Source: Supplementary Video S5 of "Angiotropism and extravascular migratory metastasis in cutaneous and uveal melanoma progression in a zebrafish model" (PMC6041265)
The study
The authors examine how human cutaneous and uveal melanoma cells interact with blood vessels, using co-cultures with endothelial tubules and xenografts in living zebrafish embryos. In the xenografts, 300 to 500 human cells are injected into the yolk sac at 2 days post-fertilization, and the fish are then kept at 34 °C.

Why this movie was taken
It is live imaging of a cutaneous melanoma xenograft, in an embryo chosen because melanoma cells were found outside the yolk. Green: C8161-GFP human cutaneous melanoma cells. Red: blood vessels of the Tg(kdrl:Hsa.HRAS-mCherry) line, with mCherry in endothelial cells. The field includes the caudal vein. The larva is anaesthetised and held in low-melting agarose. Single panel, Zeiss LSM 700 confocal, 25x oil objective, z-volumes with 1 to 2 µm resolution. Imaging starts from about 30 h after injection, one acquisition every 25 min, for about 10 h. No clock or scale bar is visible in the frames supplied.

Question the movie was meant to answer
Where are the melanoma cells relative to the vessels, and do their position and shape change over time?

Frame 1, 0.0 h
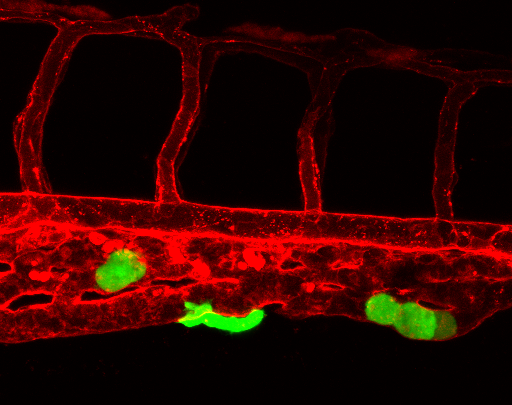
The system is the tail circulation of a zebrafish embryo a little over three days old, carrying human melanoma cells. HRAS-mCherry marks endothelial membranes, so vessels appear as outlined tubes: the caudal artery along the trunk axis, intersegmental vessels rising to the dorsal longitudinal vessel, and below the artery the honeycombed caudal vein plexus. Blood normally runs tailward in the artery and returns through this plexus, whose channels also house blood-forming tissue. C8161 cells injected into the yolk probably arrived through the bloodstream, since large human cells could lodge in these channels; for any cell lying outside a vessel, a route along outer walls is also possible. The experiment asks where the cells sit relative to the endothelium.

All the melanoma cells in this field sit on the venous side, none in the artery or intersegmental vessels. A tight, lobed group of probably two or three cells lies within the plexus, with a faint GFP bleb at its headward end, and about three rounded cells cluster in a bulge of the ventral vein, apparently still enclosed by endothelium. Another cell, brighter in GFP, is stretched along the ventral wall with its smooth body on the outer side. Its ragged protrusions overlap the vessel, and the paper's three-dimensional reconstruction of this same cell shows them draped over the vein's outer surface. The cell therefore appears to cuff the vein like a pericyte, the arrangement called angiotropism (PMC4822155), rather than being caught halfway through the wall. A surface rendering could still hide a small foot inside the lumen.

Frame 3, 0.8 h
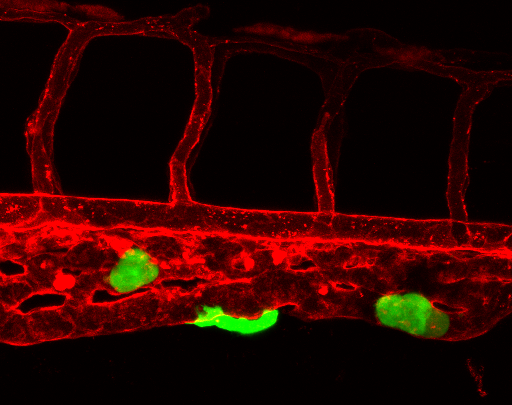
The melanoma cells are reshaping in place rather than travelling. The cluster in the ventral bulge packs together: relative to the surrounding vessels, its dimmest cell draws in toward its neighbours, and the once distinct round outlines press into one compact mass about a fifth shorter. Cell-cell adhesion with cortical contraction could do this, though pressure from flow or rotation of the group in depth could also contribute. The endothelial wall still encloses the cluster.

The plexus group keeps its place and its lobed outline, with its dorsal end against bright mCherry-positive cells and its small GFP bleb still attached at the headward end. Those compact mCherry-positive cells change position from one acquisition to the next while the vessel framework stays fixed, so they are probably blood-forming cells or their progeny that inherited mCherry from endothelium.

The stretched cell remodels its ragged protrusions slightly, but both its ends stay where they were along the wall and its body stays outside. This fits a cell settled on the outer vein surface, feeling over it, better than rapid passage through the wall. The shared shift of vessels and tumour cells is whole-tail movement, not migration.

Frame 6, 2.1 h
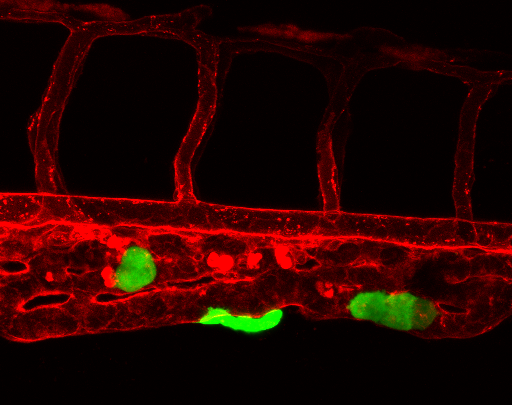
The cluster in the ventral vein is now travelling. Measured against the intersegmental vessels, all of it has crept steadily along the vein, with the leading edge gaining faster near the end, so the group is longer and thinner and its earlier compaction has reversed. The shape of the vessels and the tapering tail suggest this is headward, the expected direction of venous return. Freely flowing cells would be gone within seconds, so these are probably held by adhesion or a tight fit, either crawling as a group or being pushed by flow. They remain within the vein's outline, with no sign of exit.

A host cell meets the plexus tumour cells and may take a piece of them. A compact mCherry-positive cell reaches their headward flank by 1.3 h, where the faint GFP bleb sat, and remains there. At 1.7 h a detached GFP bead lies on the far side of that cell, and by 2.1 h a faint GFP frill overlaps it. Macrophages in this tissue hold and nibble blood stem cells in a similar way (PMC9524573), so nibbling of tumour cells is plausible, although the tumour could equally be shedding blebs. The group meanwhile rounds up and stays put.

The stretched cell's protrusions become somewhat smoother and cover less of the vein, with its body still outside and its ends in place.

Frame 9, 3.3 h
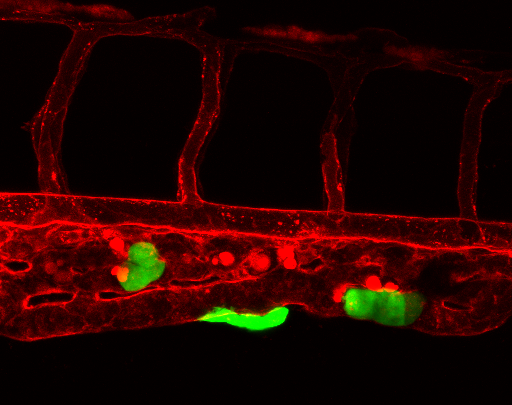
Compact mCherry-positive cells now collect around the moving melanoma cluster. One settles at its leading tip within the first 25 min and stays there as the cluster advances, while others occupy the dorsal flank, then the rear, then the flank again. Such shifts suggest motile cells, perhaps macrophages or neutrophils that inherited mCherry, although they cannot be individually tracked between acquisitions. Contact with both tumour groups makes attraction more plausible, without proving it.

The cluster creeps further headward, but its front gains mainly mid-interval and then stalls. Its rear catches up, shortening the group again, as expected for cells held by adhesion or a tight channel. It remains within the vein.

The plexus group, compact at 2.1 to 2.5 h, shows its lobes again: a dorsal cell, a ventral one and a smaller tailward bulge. Similar lobes were there at the start, so neighbouring cells pressing together and loosening explain this better than division. An mCherry-positive cell overlaps the headward flank; close apposition in depth or uptake of tumour material could explain this.

The stretched cell lengthens slightly along the wall and its body stays outside, which fits spreading over the outer surface better than crossing.

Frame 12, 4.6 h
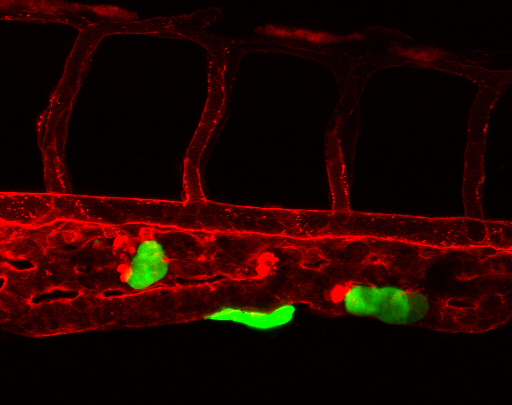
The compact mCherry-positive cells are now the most active part of the scene, while the melanoma cells hardly move. In the mid-plexus, several smooth bodies persist for the first 25 min, then a ring of small globules appears, and finally one lumpy aggregate remains. The globules could be fragments of dying cells, possibly being cleared by a phagocyte, or a vacuole-rich macrophage; coalescence of motile cells is also possible. Tiny GFP beads appear beside or on these bodies at 3.8 and 4.2 h, and another lies near the mCherry-positive cells headward of the plexus tumour group at 4.6 h. Tumour-derived fragments are therefore loose in the plexus, which strengthens the case that some of these cells are phagocytes.

Beside the vein cluster, the mCherry-positive cells leave the dorsal flank within 25 min, and one compact mass stays at the headward tip. The cluster's front gains only slightly and its rear does not follow, so it remains nearly stalled inside the vein.

The plexus tumour cells stay put. Their surface roughens at 4.2 h, most where an mCherry-positive cell overlaps the ventral lobe, then smooths by 4.6 h, so they bleb or are tugged briefly and recover.

The stretched cell's ragged fringe over the vein smooths by 4.2 h, probably as protrusions retract, while its body stays outside.

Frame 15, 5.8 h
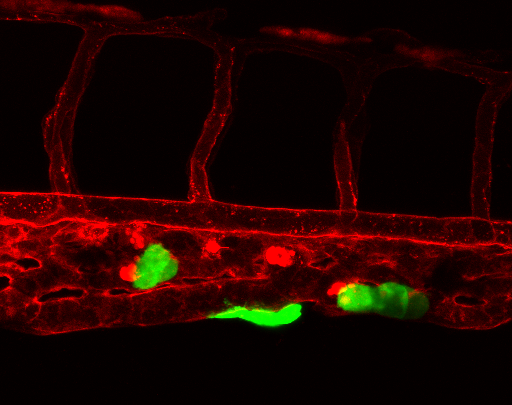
The melanoma cluster in the ventral vein resumes its headward creep, against the near stall of the previous hour. Relative to the intersegmental vessels, its front advances in every acquisition. The rear follows at first, then the dimmest, rearmost cell lags and the group stretches, as expected if adhesion or a tight fit holds it unevenly. The compact mCherry-positive mass at its tip advances with it and flattens against the leading tumour cell, with small mCherry-positive spots overlapping that cell by 5.8 h; the cluster remains within the vein.

In the mid-plexus, the globular aggregate becomes a smooth, rounded body, then lobed again. This reversibility favours a living, vacuole-rich phagocyte over progressive death, although regrouping cells could look similar. A new compact, ragged-edged mCherry-positive cell appears nearby by 5.4 h, probably also a leukocyte or blood-forming cell.

The plexus tumour cells briefly put out a dim, frilly GFP extension over the mCherry-positive bodies on their headward flank at 5.0 h, gone by 5.4 h. It could be a tumour protrusion or material being pulled away. Those bodies then merge in outline.

The stretched cell extends small ragged protrusions over the vein from 5.4 h, its body still outside, so it is probing or regripping the outer wall.

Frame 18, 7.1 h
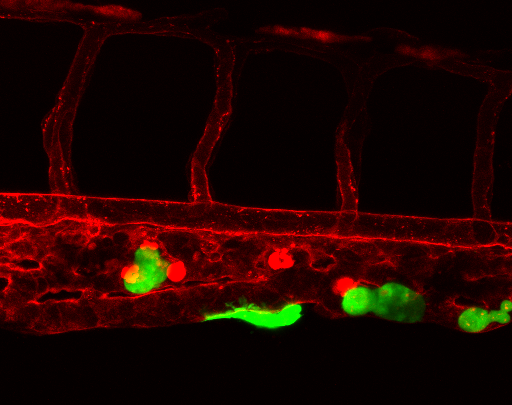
New melanoma cells enter the ventral vein from its tailward end between 6.3 and 6.7 h. One rounded cell, with smaller GFP-positive beads behind it, then stays almost in place, which fits delivery by flow or release from a tailward site followed by lodging. The beads could be blebs, fragments or a cell body constricted while squeezing through.

The older vein cluster stops advancing: its front draws back slightly and it shortens, with the mCherry-positive mass still at the tip.

The plexus tumour cells attract more company. The compact mCherry-positive cell lying tailward of them rounds up, and probably the same cell approaches by 6.7 h and touches their flank by 7.1 h. Others reach the dorsal tip, while globular bodies spread over the opposite flank: mCherry-rich overlap grows from a few percent of the tumour area at 5.8 h to about a fifth at 7.1 h, and GFP is somewhat dimmer there. This strengthens the case for phagocyte recruitment, perhaps with tumour-material uptake, although depth overlap remains possible.

The stretched cell lengthens slightly headward and sends a renewed row of protrusions over the vein's outer face, as the paper's three-dimensional reconstruction also shows, its body still outside.

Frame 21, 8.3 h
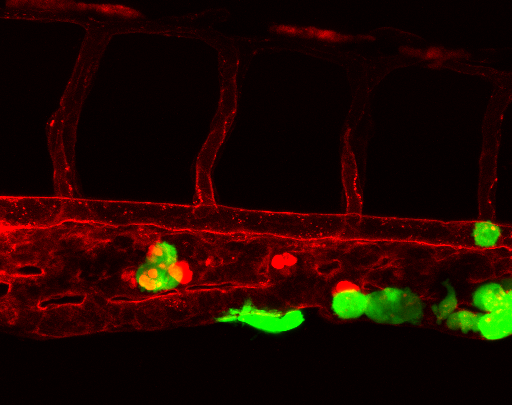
Melanoma cells now accumulate on both sides of the tail circulation. Between 7.5 and 7.9 h, a large, bright group enters the ventral vein from its tailward end, and a rounded cell appears in the caudal artery at the mouth of an intersegmental vessel, the first seen there. As wide as the lumen, it bulges slightly into the branch, then lies fully in the artery 25 min later with a rougher outline, so it is probably wedged or adherent and could impede flow.

The cell that entered earlier, or one like it, lies further headward as the new group arrives, perhaps pushed by it. By 8.3 h an irregular, elongated cell with a slender process lies ahead, suggesting active shape change, though squeezing could contribute.

The older cluster resumes its headward creep in steps, its lead cell sliding under the mCherry-positive mass, which now caps it. On the plexus tumour cells, mCherry-positive bodies come to overlap nearly half the GFP area, consistent with engulfment or close layering in depth, and by 8.3 h the tumour surface is studded with small blebs. Neighbouring vein cells stay smooth, so the blebbing is local and may signal stress or early death.

The stretched cell partly retracts its headward tip while a thin process reaches outward, away from the vein; its body stays outside.

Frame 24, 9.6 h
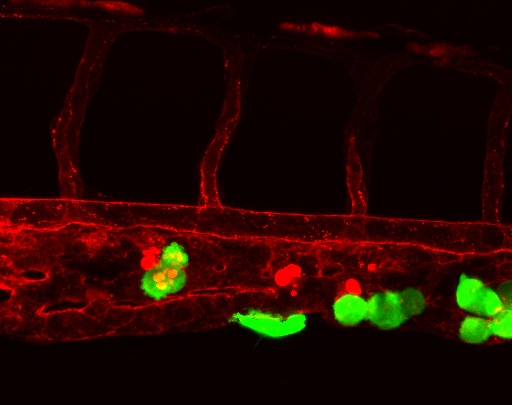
The caudal artery clears its melanoma cell: the rounded cell at the intersegmental vessel is gone by 8.8 h, so its arrest was brief. Arterial flow probably carried it tailward.

In the vein, the older cluster nearly stalls while its members round into three distinct cells. The group behind it stays lodged at the tailward end. Its slender leading cell is no longer separate by 8.8 h, having probably retracted into the group, whose front cells then round up. The mCherry-positive cap stretches toward the headward tip by 8.8 h, becomes lobed, then rounds up on the dorsal side. This favours a motile leukocyte over passive debris.

On the plexus tumour cells, the tailward mCherry-positive body disappears by 9.2 h while others gather on the headward flank. Globules overlap the lobed GFP interior, covering about half of it at 9.2 h, with GFP slightly dimmer beneath them. Surface blebs persist and enlarge, most clearly on the dorsal lobe. Dying or stressed tumour cells being consumed by phagocytes would explain both, but uptake in either direction or layering in depth remains possible.

The stretched cell retracts its headward tip, shortening by about a tenth, and compacts its fringe while keeping its thin outward process. Its body remains on the outer wall of the vein, and no crossing has been demonstrated.

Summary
The tail circulation traps C8161-GFP melanoma cells, probably delivered by blood from the yolk, mainly in its venous bed, while one cell cuffs the vein from outside. At 0 h, a lobed group of probably two or three cells sits in the caudal vein plexus, rounded cells fill a bulge of the ventral vein, and a stretched cell lies along the vein's outer ventral wall. The vein cluster then creeps headward in steps, covering about half an intersegmental spacing by 9.6 h, nearly half of it within 2.1 h. Such slowness suggests adhesion or a tight fit, with crawling or flow supplying the force. The plexus cells stay put, round up at 2.1 to 2.5 h, become lobed again and bleb from 8.3 h. Compact mCherry-positive cells, probably leukocytes, gather on the plexus group from 1.3 h and on the vein cluster from 2.5 h. More melanoma cells enter the vein from tailward between 6.3 and 7.9 h and lodge there. One cell plugs the caudal artery at an intersegmental branch at 7.9 to 8.3 h and is gone by 8.8 h. The stretched cell remodels its protrusions throughout but stays on the outer wall.

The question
The movie largely answers this for the stretched cell. Its body lies outside the ventral endothelial line in every frame, and the paper's three-dimensional reconstruction shows its ragged fringe draped over the vein's outer surface, so the apparent straddling is cuffing seen in projection. This matches angiotropism, the pericyte-like placement of melanoma cells on outer vessel walls (PMC4822155). Its shape changes: the fringe thins by 4.6 h, regrows by 7.1 h, and the headward tip retracts by 8.8 h. Its place does not, since its tailward end stays fixed throughout, so migration along the vessel is not shown. In mouse brain, C8161 cells advanced along vessels by an average of 71 µm in a week (PMC4822155), a pace at which ten hours would show little. Most other melanoma cells appear to lie inside the venous bed, where the vein cluster changes both position and shape. No cell is seen crossing the endothelium. The outer cell was there from the start, so its route is unknown, and plexus enclosure is uncertain in projection. In zebrafish, endothelium can also enwrap arrested tumour cells and exclude them from the lumen (PMC8222393), so earlier exit remains possible.

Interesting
First, host cells may be eating the plexus tumour cells. Small GFP beads and frills appear beside mCherry-positive cells at 1.7 to 5.0 h. From about 6 h mCherry-positive globules spread over the tumour group, covering about a fifth of it at 7.1 h and about half at 9.2 h, and its surface blebs from 8.3 h. Macrophages in this tissue nibble or engulf blood stem cells (PMC9524573). Contact is fairly certain, uptake is not: the tumour cells could be engulfing host material, or the two could be layered. A macrophage reporter, a death marker, orthogonal sections and macrophage depletion would separate these.

Second, the cell outside the wall is elongated with ragged protrusions and a thin outward process, whereas cells within the vein are mostly rounded. The paper's uveal melanoma movie shows a similar contrast between a ragged cell on an outer vessel wall and rounded cells in or beside vessels. Escape from confinement, or matrix contact, may permit spreading. Confidence is moderate with so few cells; many embryos could be scored, and integrin or Rho-kinase signalling inhibited.

Third, the vein cluster moves slowly as a unit, with an mCherry-positive cell at its tip from about 2.5 h. The creep is clear, but its driver and any role for that companion are not. Fast imaging of blood flow, reversible heart arrest and leukocyte depletion would test this.

